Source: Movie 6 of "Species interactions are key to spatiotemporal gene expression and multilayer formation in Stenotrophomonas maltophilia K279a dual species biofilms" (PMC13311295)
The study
The authors grow the bacterium Stenotrophomonas maltophilia alone or with Pseudomonas aeruginosa or Staphylococcus aureus, image the living biofilms in 3D over time, and use fluorescent promoter reporters to ask when and where genes are expressed.

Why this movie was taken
It follows the promoter of smlt2713, which encodes a hemophore HphA-like protein linked to iron and heme acquisition. S. maltophilia strain sm454 carries the plasmid reporter pBBR1MCS::smlt2713::mScarlet; red reports promoter activity, not simply cell presence. P. aeruginosa PAO1 constitutively makes sfGFP (green). Columns, by the printed labels: left, sm454 reporter alone; middle, sm454 reporter with PAO1, green channel turned off; right, the same coculture with both channels shown. (The written legend swaps middle and right.) Rows show an oblique 3D view, top view and side view. Static growth, 10% LB, 37°C. Printed clock 0 to 72 h; scale bar 40 µm (top views). The text calls the microscope both lattice light sheet and confocal.

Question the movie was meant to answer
How does the smlt2713 reporter signal behave over time and biofilm depth with and without PAO1?

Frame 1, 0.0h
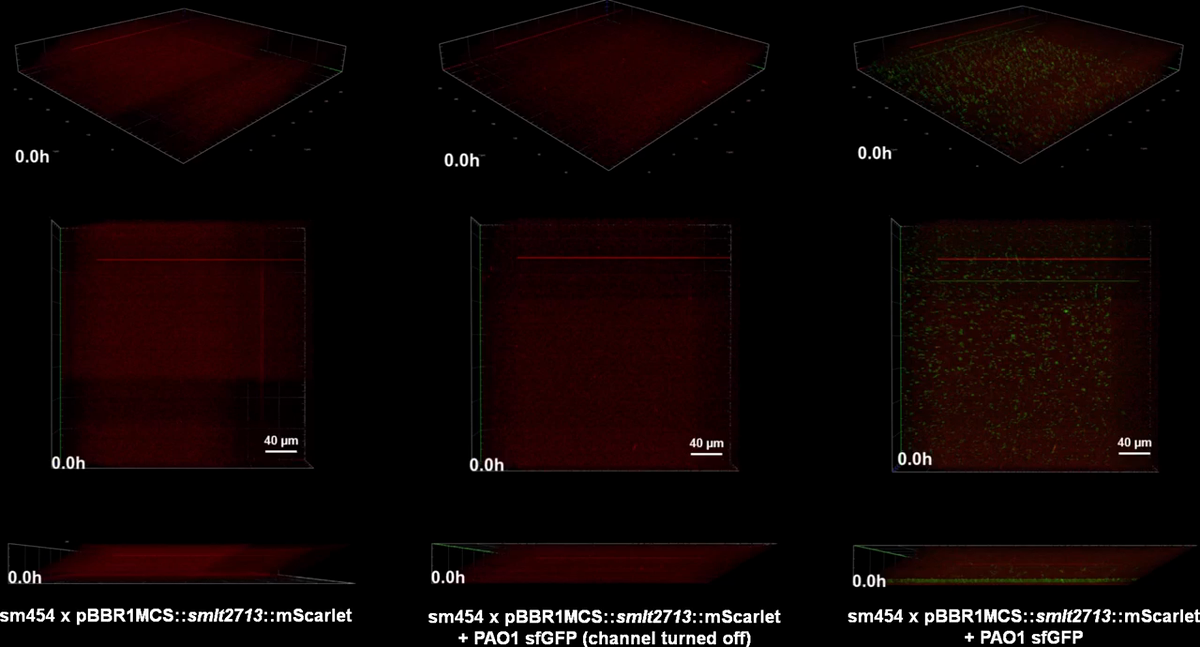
Stenotrophomonas maltophilia, alone or sharing a surface with Pseudomonas aeruginosa, is about to build a biofilm in which iron supply may become limiting. Iron-starved bacteria generally relieve Fur repression and make siderophores and heme-uptake systems. In Acinetobacter, HphA is a secreted hemophore that captures heme from hemoglobin and delivers it to an outer-membrane receptor; the smlt2713 product probably works similarly. PAO1 could deepen iron scarcity with its own chelators, pyoverdine and pyochelin, so a neighbour might raise demand for this system, though crowding and oxygen depletion within S. maltophilia's own biofilm could also alter expression. Because mScarlet is typically long-lived, its signal will record accumulated promoter output and may lag behind shutdown.

At 0 h the community is at the attachment stage. PAO1 cells lie as scattered single rods and small clusters, and the side view places most of them in a thin layer at the base, with no towers or mat above. The smlt2713 reporter resolves no cells in either condition: its faint, diffuse haze fills the volume, as background would, so promoter activity is not distinguishable yet. S. maltophilia is visible only through this reporter, so silent cells may already be attached, and their number cannot be judged.

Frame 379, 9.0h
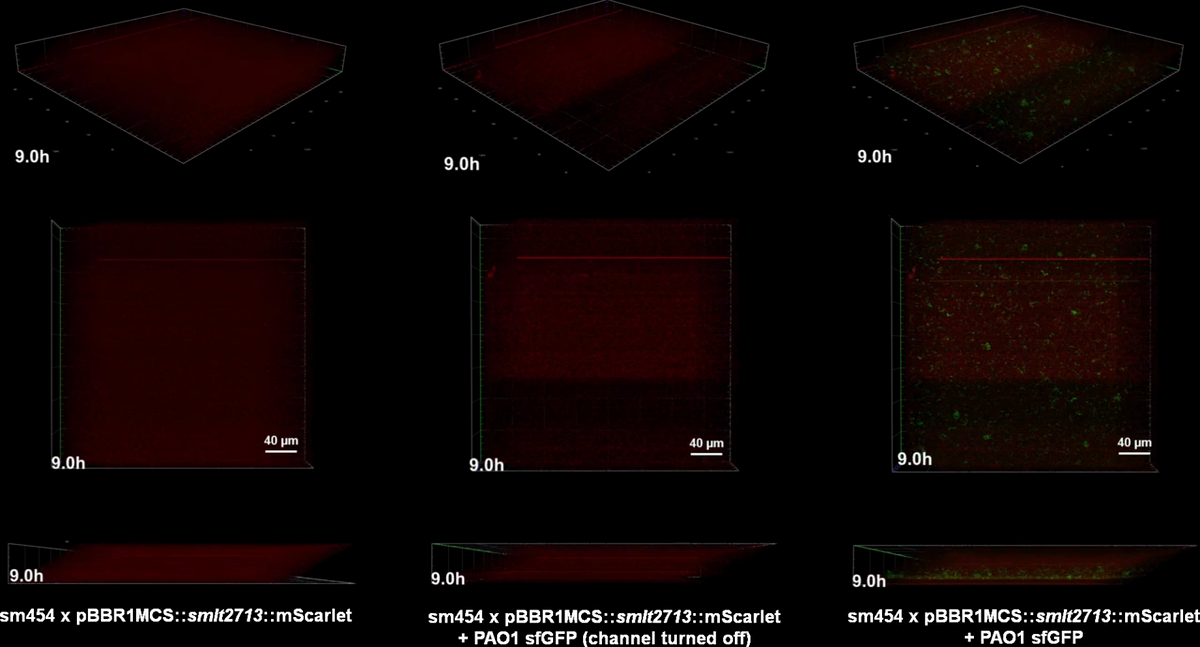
PAO1 reorganises its foothold during these first nine hours, while the smlt2713 promoter still gives no lasting response in either condition. The dense carpet of PAO1 rods persists at 1 h but is much sparser by 3 h. Many early attachments may have been reversible, as is known for P. aeruginosa, with cells leaving the surface; dimmer sfGFP or a focus shift could also thin the visible population. From about 6 to 9 h, compact PAO1 clusters become more conspicuous, and the side view now shows their signal extending above the basal layer. Division of cells that stayed, together with aggregation, probably builds these microcolonies.

The reporter remains mostly a diffuse haze whose bands come and go between time points, too abruptly for long-lived mScarlet, so they are not promoter switching. At 3.5 h, part of the coculture shows a straight-edged patch of bright, cell-scale reporter foci near the base, absent at 3.0 h and gone by 4.0 h. Cells could not make and lose mScarlet that fast, so this is an acquisition fault or passing material, not induction. One small hooked speck at the coculture's edge has been there since the first half hour, before any response, and may be a fixed particle or clump. Either iron demand is still low, or S. maltophilia is too sparse or its mScarlet too scarce to detect.

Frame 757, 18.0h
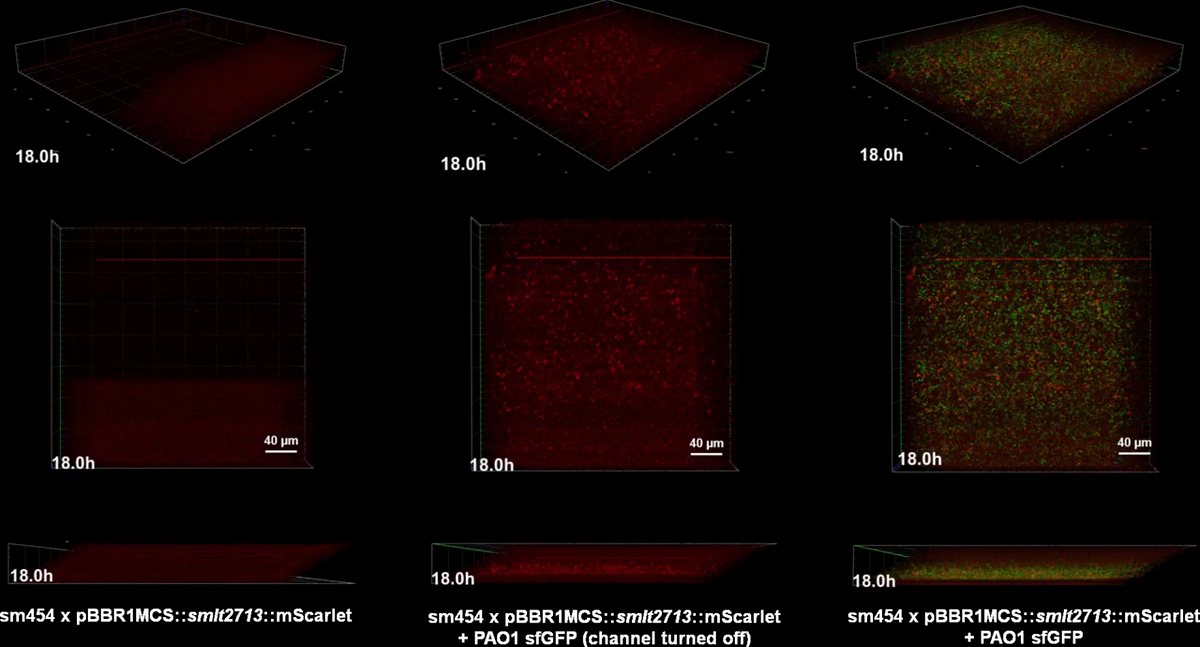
The smlt2713 promoter now becomes detectable in S. maltophilia, but only where PAO1 is present. In coculture, a few discrete mScarlet foci stand out from about 14 h, then multiply and brighten through 18 h, while the reporter grown alone still shows only haze. PAO1 meanwhile expands from scattered clusters into a dense layer, and the side view places the reporter foci within that same basal layer, so the two species are closely intermixed.

Probably PAO1's growth, with its siderophores, draws down available iron until S. maltophilia relieves repression of heme capture. Local oxygen loss or stress could contribute, and PAO1 might simply help more S. maltophilia attach, since no constitutive marker counts those cells. Bleed-through is unlikely to explain the foci, as PAO1's earlier bright clusters had no reporter counterpart. Multiplication of expressing cells and recruitment of newly active ones both fit the rise; mScarlet maturation means activation began somewhat before it became visible.

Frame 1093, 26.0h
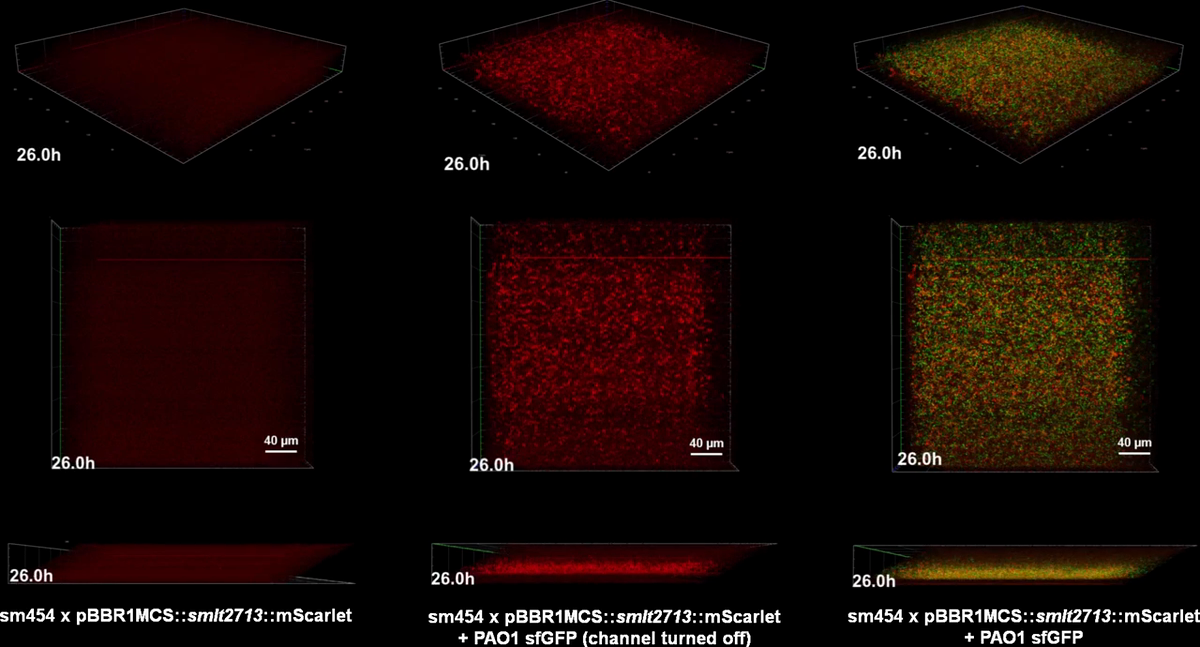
S. maltophilia now expresses smlt2713 throughout the mixed community, and the response remains dependent on coculture. Reporter foci multiply and brighten steadily from 18 h, forming a dense population by about 22 h and intensifying more modestly to 26 h. Mean output probably outpaces mScarlet's dilution by growth, although more S. maltophilia cells could also strengthen the signal.

Reporter foci and PAO1 intermingle across the surface instead of forming separate territories. Activity this widespread fits a diffusible cause, such as siderophores lowering available iron, but in so fine a mixture contact or local oxygen loss would look similar. The side view shows reporter signal consolidating into a nearly continuous basal band that overlaps PAO1; that overlap reflects neighbours stacked along the view, not shared expression.

The reporter alone still shows only fluctuating haze, so 26 h in this medium has not produced a detectable response without PAO1, though its cell density remains unknown.

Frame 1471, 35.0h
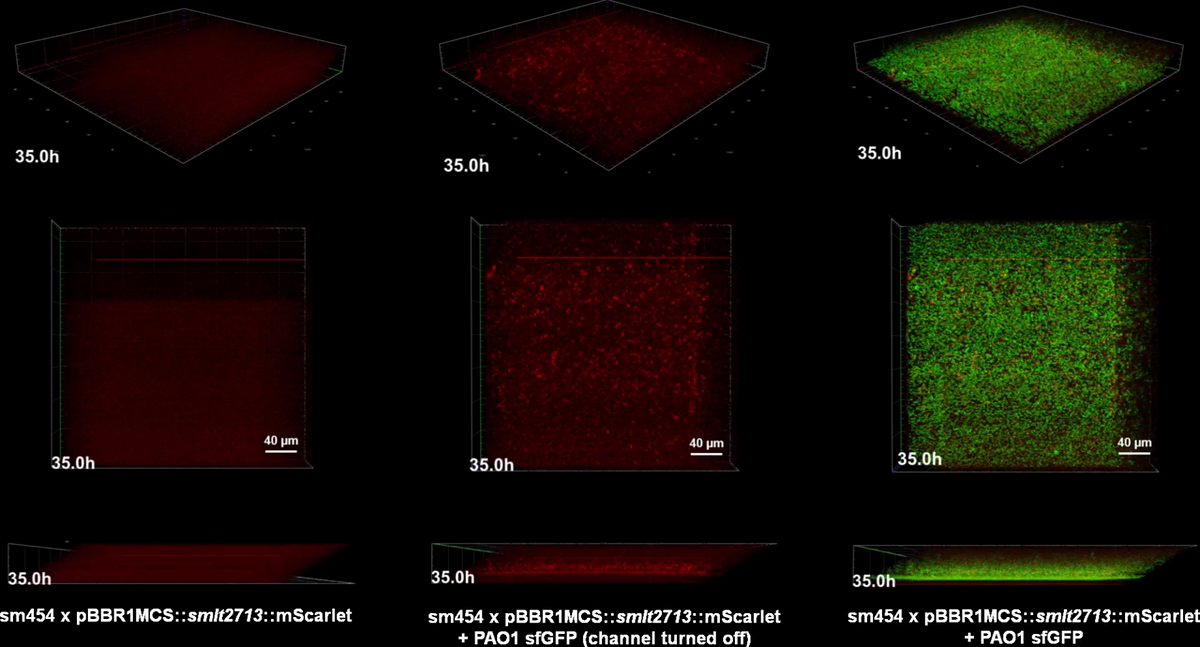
S. maltophilia's smlt2713 response passes its peak at about 27 h, and PAO1 then takes over the mixed biofilm. Reporter foci are brightest and about as numerous as they ever become at 26.5 to 27 h, ease from 27.5 h, and by 35 h have fallen to little over half their number, with contrast over the haze down by about a third. PAO1 surges only later: its sfGFP dips slightly near 28 h, climbs from about 29.5 h, rising first on one side of the field, and doubles by about 32 h as a nearly continuous carpet. In side view the surge begins as a thin new PAO1 sheet at the very base, beneath the level where reporter signal is densest.

More PAO1 therefore no longer means more reporter signal, and the reporter starts to fall about two hours before PAO1's surge, so that surge did not trigger the decline, though it may prolong it. If the promoter shut down, dilution of stable mScarlet by less than one division would account for this much dimming; death or detachment of S. maltophilia would look similar. Competitive displacement is plausible, but bleaching, plasmid loss or optical shielding could mimic it. Oxygen loss throughout the biofilm fits less well, since sfGFP maturation also needs oxygen.

Alone, the reporter's haze nearly vanishes at 29 h without revealing a clear expressing population, strengthening its reading as background.

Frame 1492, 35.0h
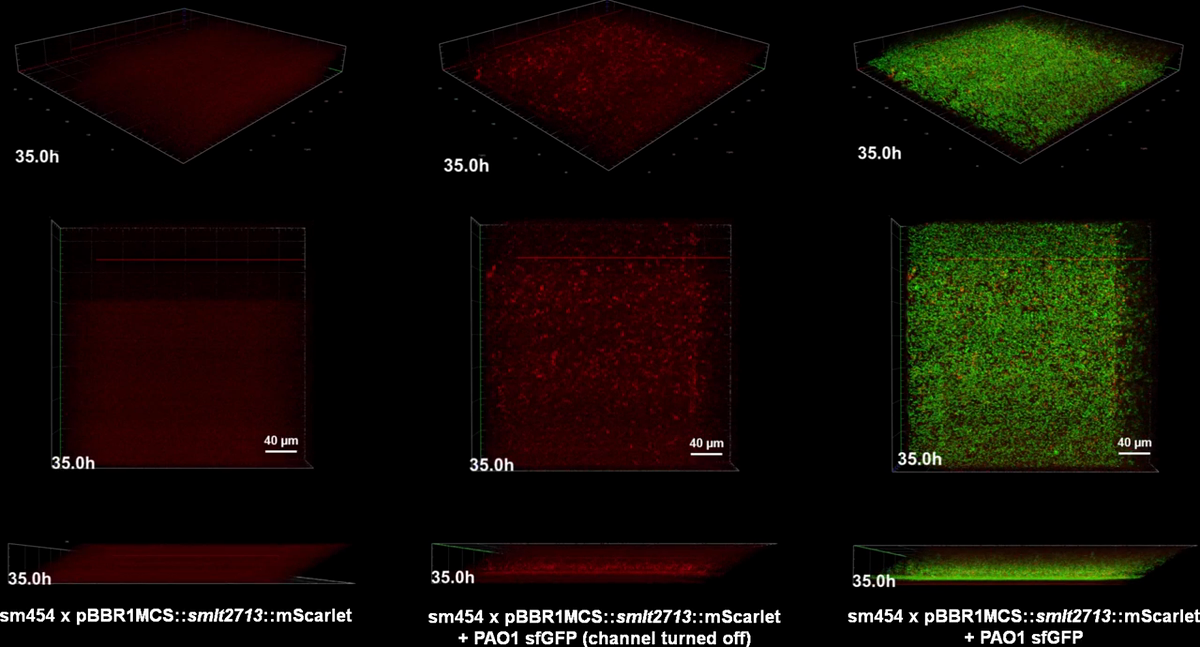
Neither community has advanced: the clock still reads 35.0 h, and S. maltophilia's reporter foci and PAO1's carpet are unchanged, so this is the same time point shown again. It cannot tell us whether the decline in smlt2713 signal is continuing or has levelled off.

The state itself is still informative. In coculture, S. maltophilia remains uneven, with scattered bright foci among much dimmer signal inside a nearly continuous PAO1 layer. That probably reflects cells or small clusters that kept the promoter active, or that divided little and so retained stable mScarlet, though local differences in cell number would look the same. Alone, the reporter shows no discrete cells, and its haze ends at a straight edge that no biofilm would form, which further supports reading it as background.

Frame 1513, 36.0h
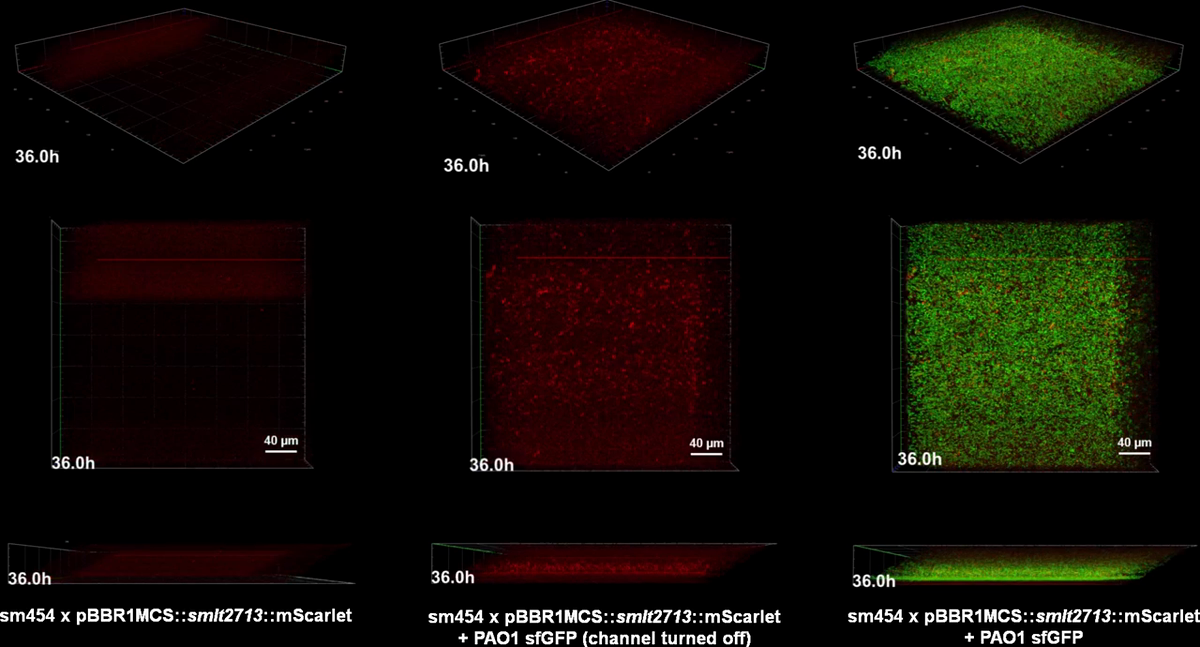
The mixed biofilm holds roughly steady over this hour. *S. maltophilia* keeps scattered smlt2713-expressing foci within an almost unbroken PAO1 layer, and the side view still shows the reporter as a low band overlapping PAO1, densest just above PAO1's brightest basal sheet. The steep loss of reporter signal therefore seems to have slowed, probably because residual promoter output, or stable mScarlet in slowly dividing cells, offsets dilution.

The reporter-only community does not switch on: at 35.5 h a straight-edged, uniformly saturated block appears and is gone by 36 h, far too fast for mScarlet to be made and lost, so it is an acquisition fault. A few faint specks at 36 h could be the first expressing cells, but they are too sparse to separate from noise.

At 35.5 h the coculture's diffuse reporter haze also halves along a straight edge, then recovers, yet the foci inside that strip keep their number and contrast. The haze is therefore background laid over the cells, and its flicker does not explain the fall in foci after 27 h.

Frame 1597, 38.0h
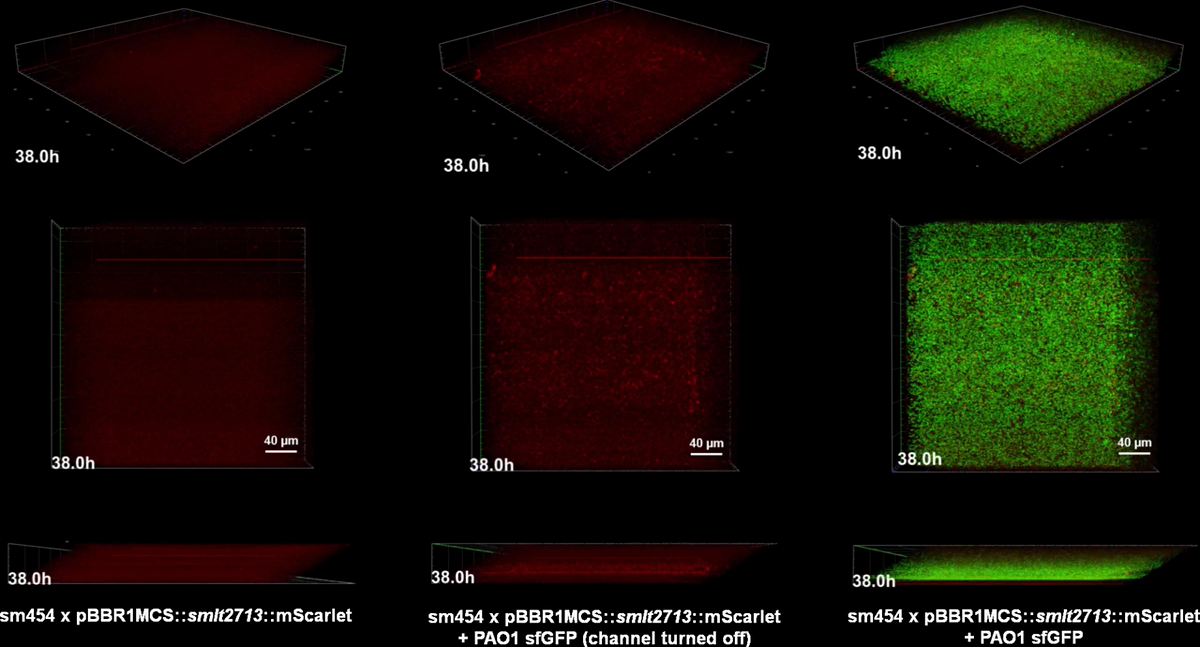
*S. maltophilia*'s smlt2713 signal falls again inside the mixed biofilm while PAO1 expands. Reporter foci stay prominent through 36.5 h, then dim from 37 h, and by 38 h their number and contrast are both down by more than a third, with a fainter, thinner band in the side view. The slower loss at 36 h was therefore only a pause.

Over the same two hours PAO1's sfGFP rises by about a quarter, remaining gaps in the carpet close, and its signal fills in above the basal sheet. The two changes coincide, so growing PAO1 may be crowding out, burying or shading the expressing cells. Reduced promoter output with dilution of stable mScarlet remains an alternative, perhaps because iron demand has been met by other means or expression is failing under competition. Loss of *S. maltophilia* cells would look the same. A general drop in red detection fits poorly, because the diffuse background hardly changes.

Alone, the reporter still shows only shifting, straight-edged background and isolated specks, with no expressing population.

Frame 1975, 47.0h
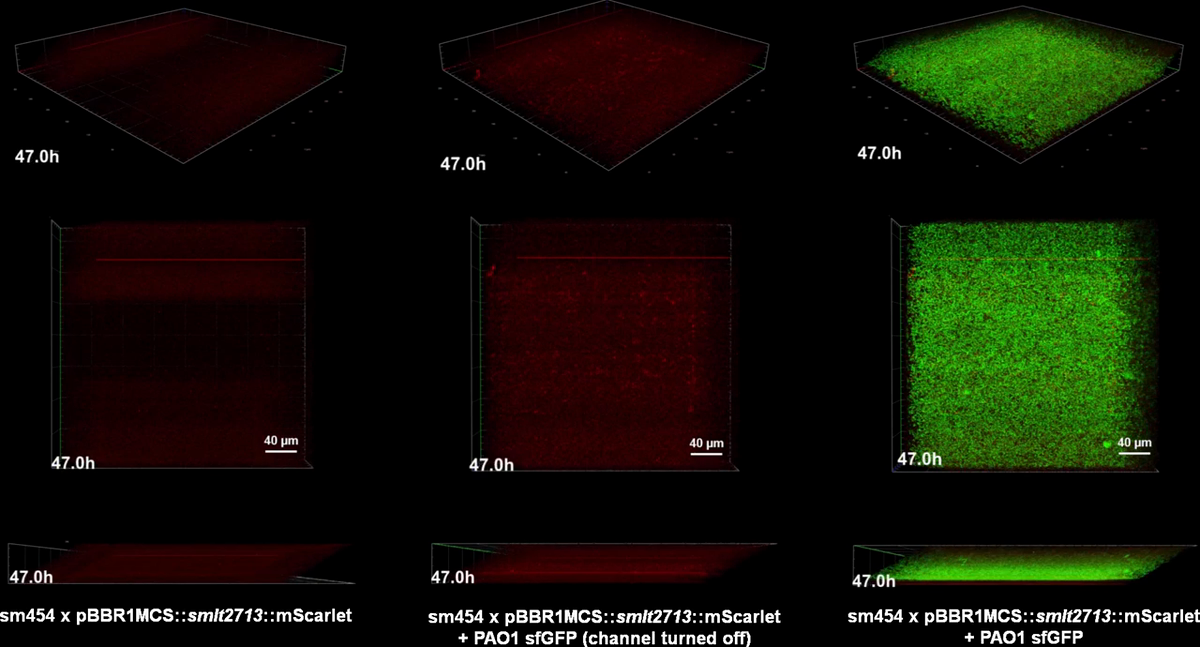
*S. maltophilia* settles into a low smlt2713 state within a PAO1-dominated biofilm. Its foci in coculture keep fading after 38 h, falling to about half their number by 40 h, and then change little. By 47 h a sparse, dim population and a faint basal band remain. Slow growth in a crowded layer would dilute stable mScarlet only slowly, so this residue may be old reporter rather than active transcription. Weak continuing expression, or a few surviving cells among many lost, would look the same.

PAO1 still gains ground, though more slowly: its sfGFP rises by roughly a sixth from 38 to 47 h, and the side view shows signal strengthening above the basal layer. It is probably approaching a space- or nutrient-limited state. From 41 h, a few compact, bright PAO1 clumps appear, most at different places at successive time points, and by 47 h some lie above the basal layer. One holds nearly the same place from 44.5 to 47 h. Drifting aggregates, some of which settle for hours, fit this better than fixed microcolonies, and they have no obvious reporter counterpart.

The reporter alone still shows only shifting background, with no expressing population.

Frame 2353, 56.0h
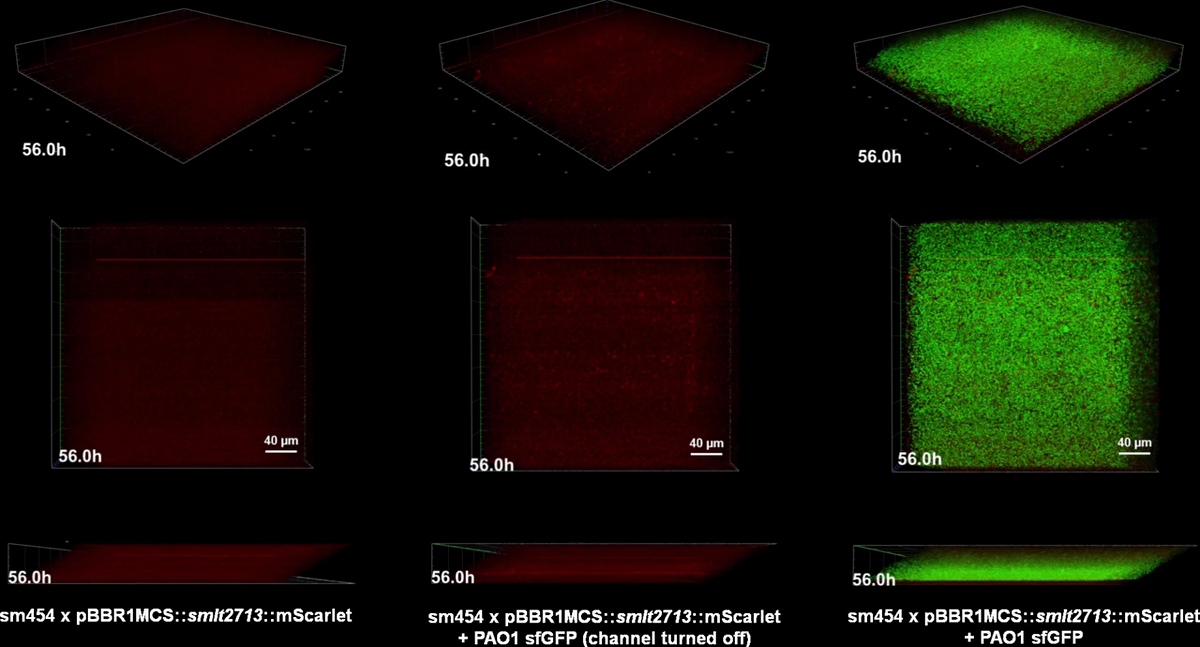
The mixed community has reached a near-stationary state, with *S. maltophilia*'s smlt2713 signal still ebbing very slowly. Its sparse foci in coculture dim slightly between 47 and 56 h, and the basal band becomes harder to separate from background. So slow a loss fits stable mScarlet persisting in cells that barely divide, but weak continuing transcription balanced by slow turnover would look alike. The small hooked cluster at the field's edge stays in place, but it has kept the same shape since the first half hour, so it cannot count as a survivor of the response.

PAO1 holds its dense basal carpet without clear further thickening. The bright clumps seen at 47 h are gone by 56 h. One stays put until 48.5 h, so at least some aggregates attach for a while before they leave or disperse.

Alone, the reporter's haze now rivals the coculture's diffuse signal, yet it still shifts in straight-edged bands and contains no population of cells. Only discrete foci, not total brightness, are therefore reliable evidence of promoter activity.

